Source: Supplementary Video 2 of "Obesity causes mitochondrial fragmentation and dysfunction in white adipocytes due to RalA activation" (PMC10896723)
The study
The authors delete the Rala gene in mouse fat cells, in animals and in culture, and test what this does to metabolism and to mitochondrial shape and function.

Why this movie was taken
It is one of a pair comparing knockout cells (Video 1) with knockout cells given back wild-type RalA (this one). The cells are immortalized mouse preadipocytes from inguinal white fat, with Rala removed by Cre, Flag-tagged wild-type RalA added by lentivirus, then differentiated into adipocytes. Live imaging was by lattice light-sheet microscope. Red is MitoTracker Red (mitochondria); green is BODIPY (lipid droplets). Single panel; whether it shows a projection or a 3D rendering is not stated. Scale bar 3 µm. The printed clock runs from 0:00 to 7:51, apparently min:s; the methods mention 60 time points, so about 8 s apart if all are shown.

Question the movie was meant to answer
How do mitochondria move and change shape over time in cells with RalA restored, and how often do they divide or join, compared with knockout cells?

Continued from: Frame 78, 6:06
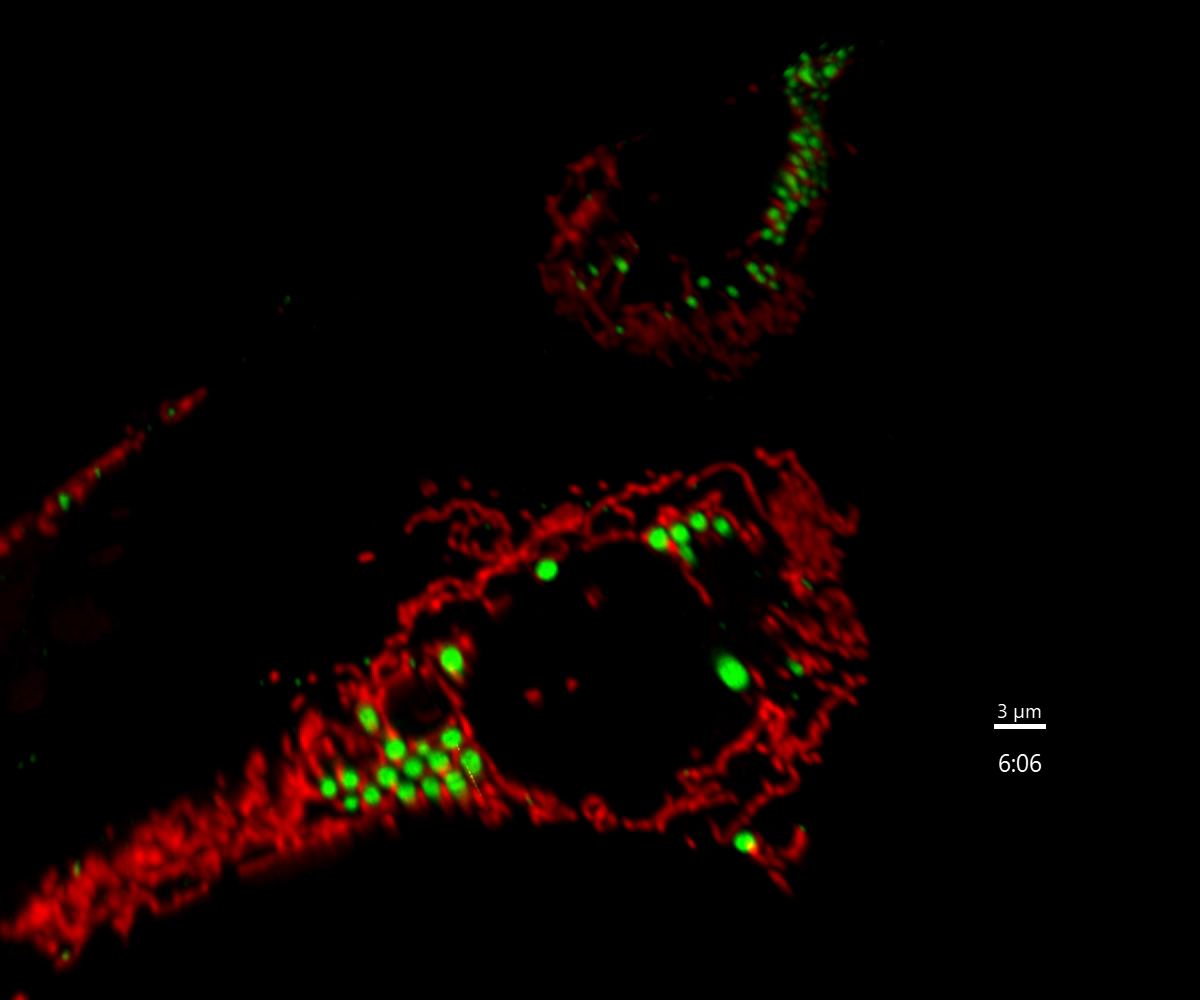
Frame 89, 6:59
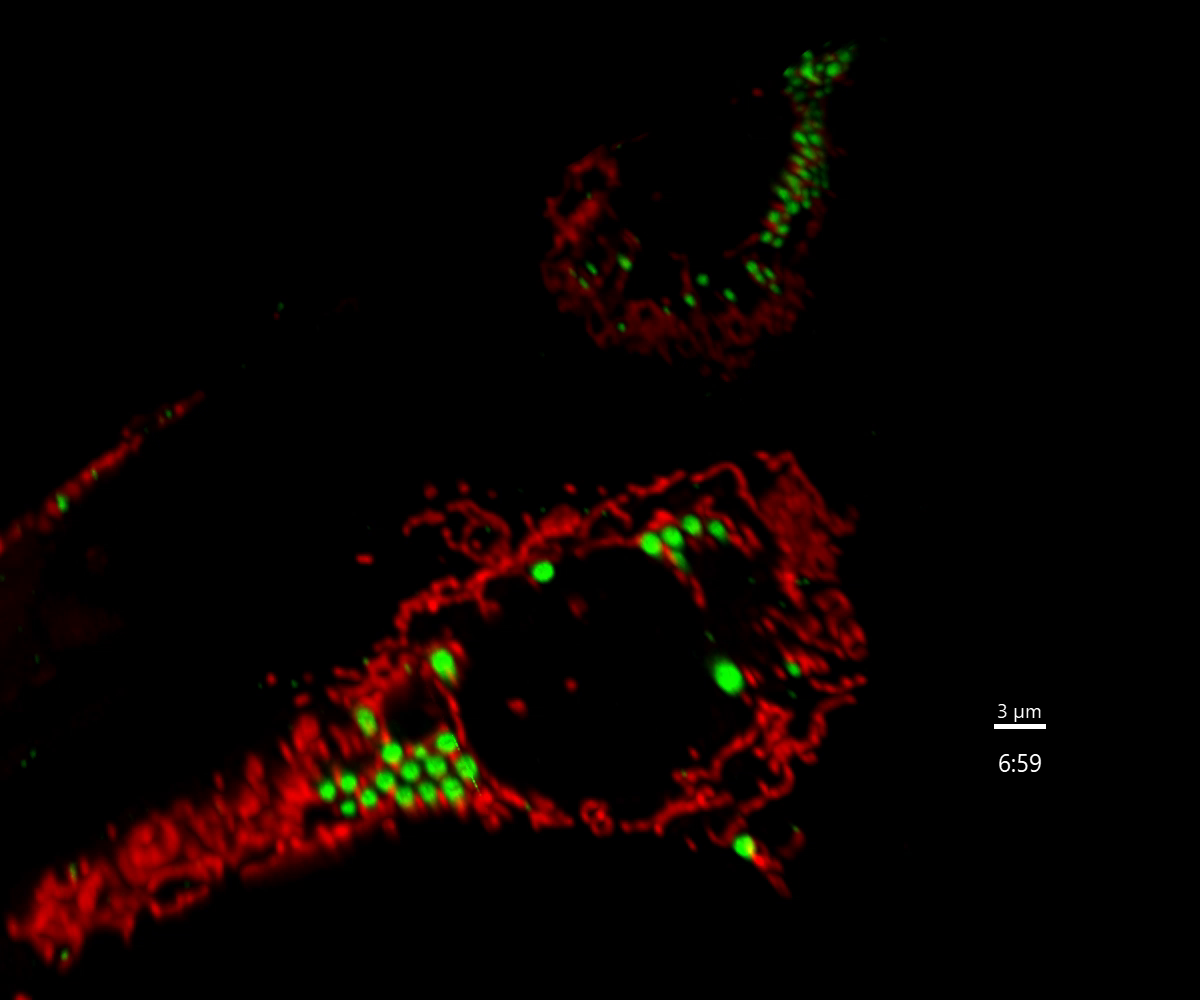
The adipocyte's contents now shift unevenly, mostly after 6:40. Two mitochondria over the nucleus move about 1 µm, and several droplets along the nuclear border move roughly 0.2–0.6 µm in much the same direction. A third mitochondrion over the nucleus stays put, and the upper neighbouring cell does not share the movement. Whole-field drift is therefore unlikely; cytoplasm at one depth is probably being displaced by actomyosin tension or slight cell deformation, though motors could move individual mitochondria.

At the lower margin, the hooked mitochondrion dims abruptly at about 6:20 but keeps its shape and place, so it has probably tilted or moved partly out of the imaged depth rather than fragmented. The droplet beside it keeps its MitoTracker overlap. A thin looped tubule near the upper margin thins by 6:40 and shows a gap from 6:49, with both arms still bright. This is a candidate division, but tilting is possible.

The detached mitochondrion remains a flat rod, supporting a passing tilt earlier. The neighbour's process shortens little, and the packed droplets stay separate.

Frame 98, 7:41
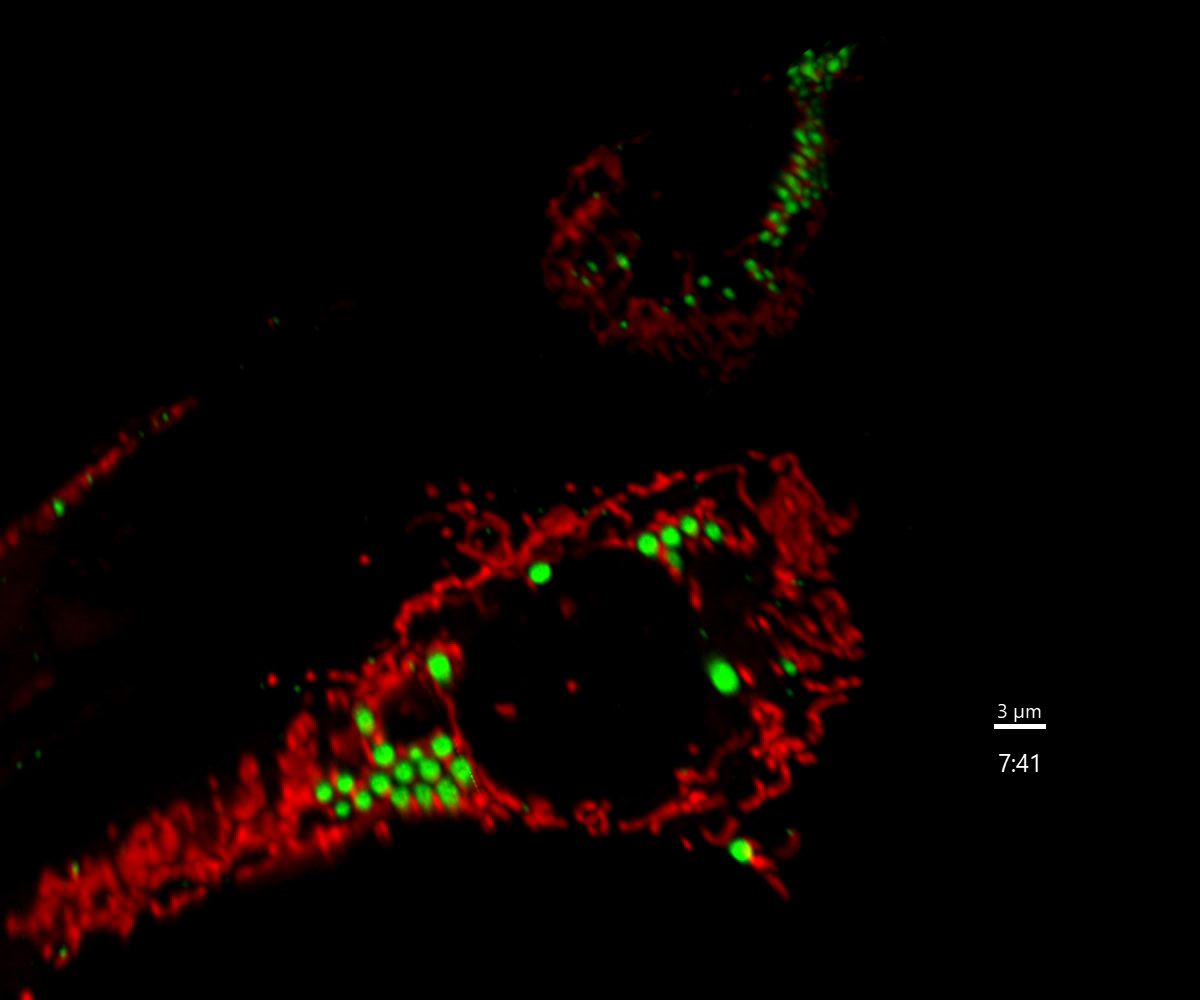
The adipocyte's inner cytoplasm finishes its displacement and settles. The two mobile mitochondria over the nucleus move another 0.5–0.7 µm, mostly before 7:08, then slow sharply, while the third stays put. Nearby droplets shift less in roughly the same direction. Such a brief, slowing movement fits local relaxation or a small contraction better than sustained flow, though force was not measured.

The thin loop near the upper margin keeps its gap while its outer arm fades, so movement in depth may contribute. Beside it, a bead at the tip of an inner strand separates by 7:41 and stays bright, leaving a visible small product; this is a stronger candidate division, although a link at another depth cannot be excluded. At the periphery, a gap reopens by about 7:31 between the mitochondrion beside the droplet and the one joined to the edge tubule. The marginal tubule dims along its arch around 7:22–7:41 without a clear new break. The detached mitochondrion becomes a dot again by 7:22, without a partner fragment; this repeat strengthens the case for reversible tilting.

The isolated droplet moves only about 0.3 µm and keeps MitoTracker overlap at its outer rim. The neighbour's process retracts another 0.3–0.4 µm, and the packed droplets remain separate.

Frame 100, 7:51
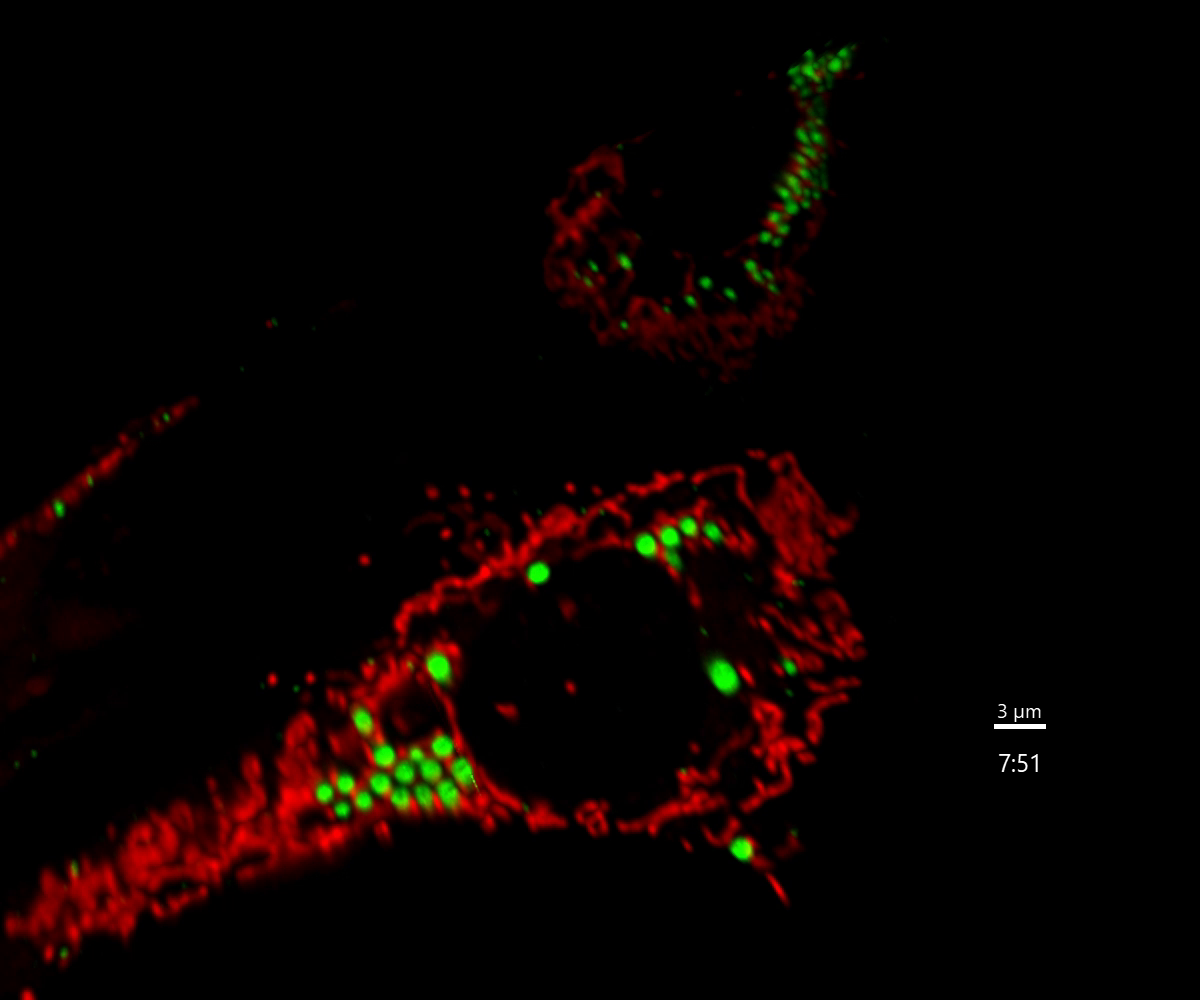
The adipocyte's mitochondria keep their places in this last step, but their brightness changes from one to the next. The tubule beside the isolated droplet dims while the rod beyond it brightens, and the thin loop near the upper margin fades strongly while the bead freed beside it stays bright. Such opposite changes within ten seconds fit small movements in depth better than dye loss or fragmentation. MitoTracker still overlaps the droplet's rim, somewhat less than before, so a possible contact has weakened in view rather than clearly ended. The arch of the marginal tubule partly brightens again, but its older gap remains open.

The mitochondria over the nucleus are almost still, so the inner cytoplasm has settled. The detached mitochondrion remains a dot, the neighbour's process holds its position, and the packed droplets stay separate.

Over nearly eight minutes, this RalA-restored cell shows local mitochondrial movement within a stable network, with several candidate divisions and fusions at its thin periphery. Their rates, and RalA's contribution, need scoring in depth across many cells against the knockout.

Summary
White adipocytes store triglyceride in lipid droplets, while division, fusion and cytoskeletal transport shape their mitochondria. Over 7:51, this RalA-restored adipocyte kept a mixed network: tubules and loops around the probable nucleus, short peripheral pieces and a dense mass in its process. Change was mostly local. The isolated droplet at the lower margin moved in bursts (0:33–1:07, 4:36–5:33) and swung partly back by 6:06. A detached mitochondrion switched between rod and dot (dot by 3:15, rod by 6:06, dot again by 7:22) without leaving a partner, so it probably tilted. At the thin periphery, links between mitochondria were lost (about 1:25, 3:24–4:17, 6:49, 7:41) and gained (about 2:50, 3:15, 4:07); movement in depth could explain some of these. After about 6:40, droplets and two mitochondria over the nucleus shifted together, then slowed by 7:41, consistent with local cytoplasmic displacement. Packed droplets neither merged nor clearly shrank, and a neighbour's thin process drew back intermittently, by nearly 3 µm in all; early on, the upper neighbour also shifted.

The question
This movie answers it partly. Most mitochondria in the RalA-restored cell keep their place for minutes, while individual ones bend, pivot or move about 1–2 µm; 2:08, 3:15 and 6:59 show this best. The best candidate division is the marginal tubule that parts by 4:17 and stays parted; a bead freed at 7:41 is another. The best candidate fusion is the short mitochondrion joined to the edge tubule from 4:07 to the end. Reliable rates cannot be given, because shared contents and full depth are not shown, and short pieces exist already at 0:00. The comparison with knockout cells is not answered. The companion knockout movie shows two cells with dense meshes of tubules, but one field per genotype, probably seen through different depths, cannot give RalA's effect; it needs blinded 3D scoring of many cells in both genotypes.

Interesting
1. The marginal tubule near the upper margin breaks at one end (3:24–4:17) just after its other end lengthens or joins a rod (2:51–3:48); a short peripheral mitochondrion also gains one link while losing another. Tension or coupled fusion and division could exchange partners in this way. I am fairly sure of the gaps, less sure that membranes divided or fused. Test with full 3D stacks, a photoactivated matrix label and labelled Drp1, in knockout and restored cells.

2. Mitochondria and droplets over or beside the nucleus shift toward the cell's process after 6:40, while a third mitochondrion barely moves. Local contraction or relaxation could displace one layer of cytoplasm. I am fairly sure of the movement, not its cause. Test with actin and microtubule labels, and with myosin II or motor inhibition.

3. The upper neighbour carries smaller droplets (many about 0.5 µm wide, against 1.1–1.4 µm) and dimmer mitochondria throughout. It may be at a different stage of differentiation or have a different membrane potential. The difference is visible, but depth and dye uptake could contribute. Test with TMRM, an adipocyte marker such as perilipin-1, and Flag staining for RalA level.

